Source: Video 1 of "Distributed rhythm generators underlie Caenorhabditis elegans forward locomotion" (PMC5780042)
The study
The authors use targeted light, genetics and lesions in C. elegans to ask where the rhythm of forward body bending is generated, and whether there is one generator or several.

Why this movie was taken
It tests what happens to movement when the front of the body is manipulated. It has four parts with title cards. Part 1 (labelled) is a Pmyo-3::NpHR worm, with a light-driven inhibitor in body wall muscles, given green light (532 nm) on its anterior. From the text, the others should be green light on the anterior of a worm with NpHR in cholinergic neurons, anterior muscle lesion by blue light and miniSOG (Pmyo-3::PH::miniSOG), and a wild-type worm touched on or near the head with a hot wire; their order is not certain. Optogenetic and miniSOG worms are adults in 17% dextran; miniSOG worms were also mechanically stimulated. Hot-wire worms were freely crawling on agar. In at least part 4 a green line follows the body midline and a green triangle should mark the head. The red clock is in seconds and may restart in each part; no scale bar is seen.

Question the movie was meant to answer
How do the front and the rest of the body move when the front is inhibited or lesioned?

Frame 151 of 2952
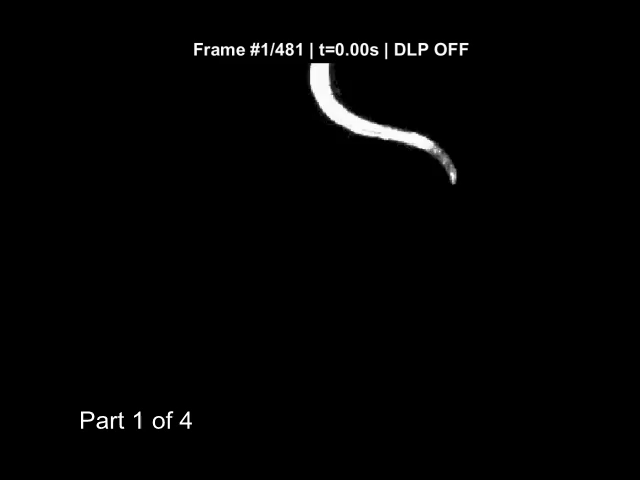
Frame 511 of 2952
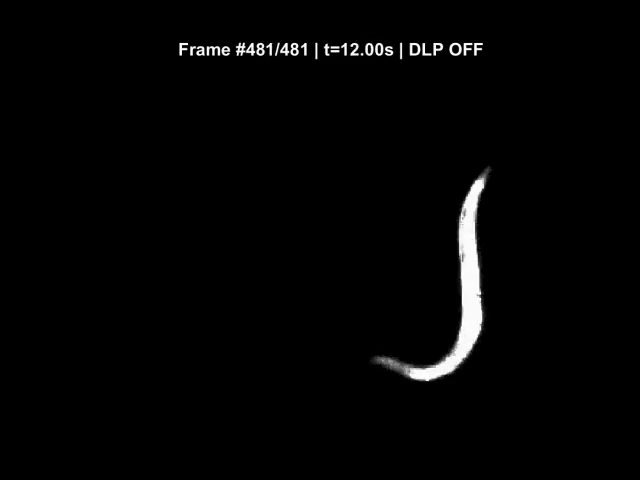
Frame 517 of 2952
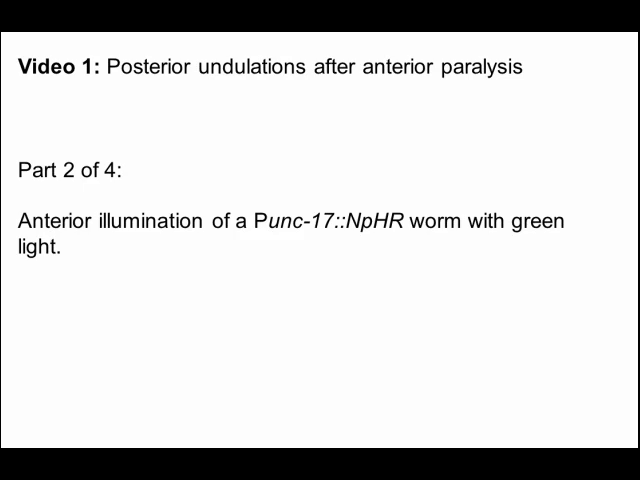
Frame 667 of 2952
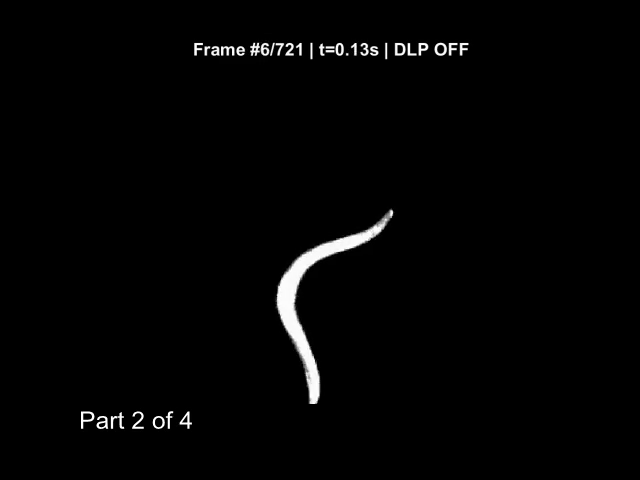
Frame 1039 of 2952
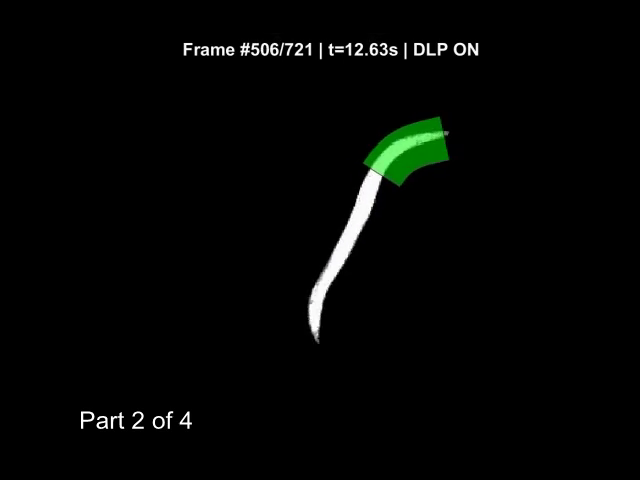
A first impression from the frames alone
Posterior rhythm speeds up when the front is silenced, whether muscle or cholinergic neurons are blocked. Seen: the posterior cycle shortens from about 0.8 s to about 0.57 s with anterior muscle inhibited, and from about 0.86 s to about 0.54 s with anterior cholinergic neurons inhibited. Established: coupled oscillators can settle at a compromise frequency, and the mechanical load of a bending front can slow a body wave. Inference: the trunk may have a faster preferred tempo that is normally held down by the head through coupling, proprioception or load. Because both blocks do it, slack or non-oscillating front muscle may be the common cause rather than loss of a particular neuron. The background predicts persistence of the posterior rhythm, not acceleration. The smaller posterior amplitude in Part 2, or arousal by light, could also raise the tempo.

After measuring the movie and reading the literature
Silencing the worm's front can speed its tail
In both worms shown, the tail beats roughly one and a half times as fast at first when light silences the front; the source paper already reports this for front muscle, but across its animals silencing front cholinergic neurons lowers tail rhythm on average.

Two things come first. The no-retinal light control cannot be run from these movies. And some of my own measurements went against the finding: Part 1's whole light period does not give one clean frequency, and two of four neck-illuminated worms with B neurons intact show no tail speeding that beats chance.

Within those limits the observation stands in 2 of 2 worms. With anterior muscle inhibited, the tail goes from 1.20 to 2.03 Hz in the first 2.5 s of light, and is at 1.43 Hz afterwards. With anterior cholinergic neurons inhibited it goes from 1.13 to 1.88 Hz, then eases to 1.4-1.5 Hz with the light still on. The paper's full-rate curvature maps show the same narrowed bands, so the coarse frame sampling is not the cause.

In other movies, neck block of muscle or cholinergic neurons speeds the tail in Video 2 (1.18 to 1.82 and 1.68 to 2.28 Hz) while the head slows, and both recover. Neck B-neuron block points the same way but fails its null. The Video 4 mock control has brief fast bands but no significant fast component; none of three B-depleted worms speeds up. The depleted worms hardly move their tails, so they are a weak test of arousal.

This is the authors' own result. They report their surprise at the faster tail, plot it, and explain normal tempo as generally intermediate between head and tail. They also discuss smaller bends going with faster tempo. Nothing substantial is left as new.

The reader's wider claim, that muscle and neuron blocks act alike, is not supported. In Figure 2D tail frequency rises significantly for muscle 0-33, is mixed for muscle 0-45 (Part 1's condition), and falls significantly on average for cholinergic 0-33, with several tails near zero. Part 2 is thus a minority outcome. Neck cholinergic block gives a tail-to-head ratio averaging near one. One hot-wire example keeps only a slow rhythm, and the viscous-front example shows no obvious tail speeding.

Seen: faster tails in these two worms and two others. Inferred: release of a faster posterior oscillator from a slower front. Untested: whether proprioceptive, neural or mechanical coupling holds the tail back, and how far smaller bends contribute.

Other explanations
1. Smaller tail bends allow faster cycles. For: the paper reports amplitude falling as frequency rises and suggests a rate limit; in Part 2 the tail slows as bend rate returns. Against: bend rate fell below its pre-light value in early Part 2, so no fixed ceiling; in Video 2 neck muscle it was unchanged, 25.1 to 25.2, which instead fits a ceiling. About 0.4 as contributor, 0.15 as sole cause.
2. Less mechanical load from a slack front. For: lower viscosity raises frequency (cited in the paper). Against: with only the neck blocked the head still bends, yet 2 of 4 tails speed. Not tested directly. About 0.15.
3. Arousal by light. Against: head and tail move oppositely in 2 of 2 passing neck worms; 0 of 3 B-depleted worms speed under the same light, though these barely move their tails so this is weak; fast tails after cord cuts without light. No no-retinal control found. About 0.07.
4. Tracking or aliasing. Against: waves before and after are recovered and full-rate kymograms agree. About 0.03.
5. Reader's common cause, slack front muscle, because both blocks act alike. Population data contradict the shared direction: cholinergic 0-33 lowers mean tail frequency. About 0.08.

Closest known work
Nearest: PMC5780042 (source, opened): same effect, same movie, same explanation. Nothing is left as new beyond a one-worm time course in Part 2, itself visible in its Figure 2B. It differs from the reader's claim in that cholinergic block lowers the mean.
PMC8560089 (opened at searched passages): brief head-muscle inhibition, phase responses; no tail-speeding in passages returned.
PMC5780044 (opened at searched passages): backward locomotion; A-neuron ablation gives uncoupled head and tail waves; different direction and cells.
PMC7930337 and PMC12193037 (abstract openings only): models of cord rhythm generators and feedback; no such result in the openings.

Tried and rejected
Whole-light-period fit in Part 1 failed its null, so a shorter window and peak intervals were used. My earlier claim that 3 of 3 Video 2 animals speed up was withdrawn: the B-neuron part fails its null. Video 4 was added as a test: mock control fails, 0 of 3 depleted worms speed; its post-light windows hold 7-8 points and are useless. Part 2's 9.5-10.7 s is too near the 3 Hz limit. Video 2 Part 4 has no light box or head mark and was not scored. Video 5 not tracked.

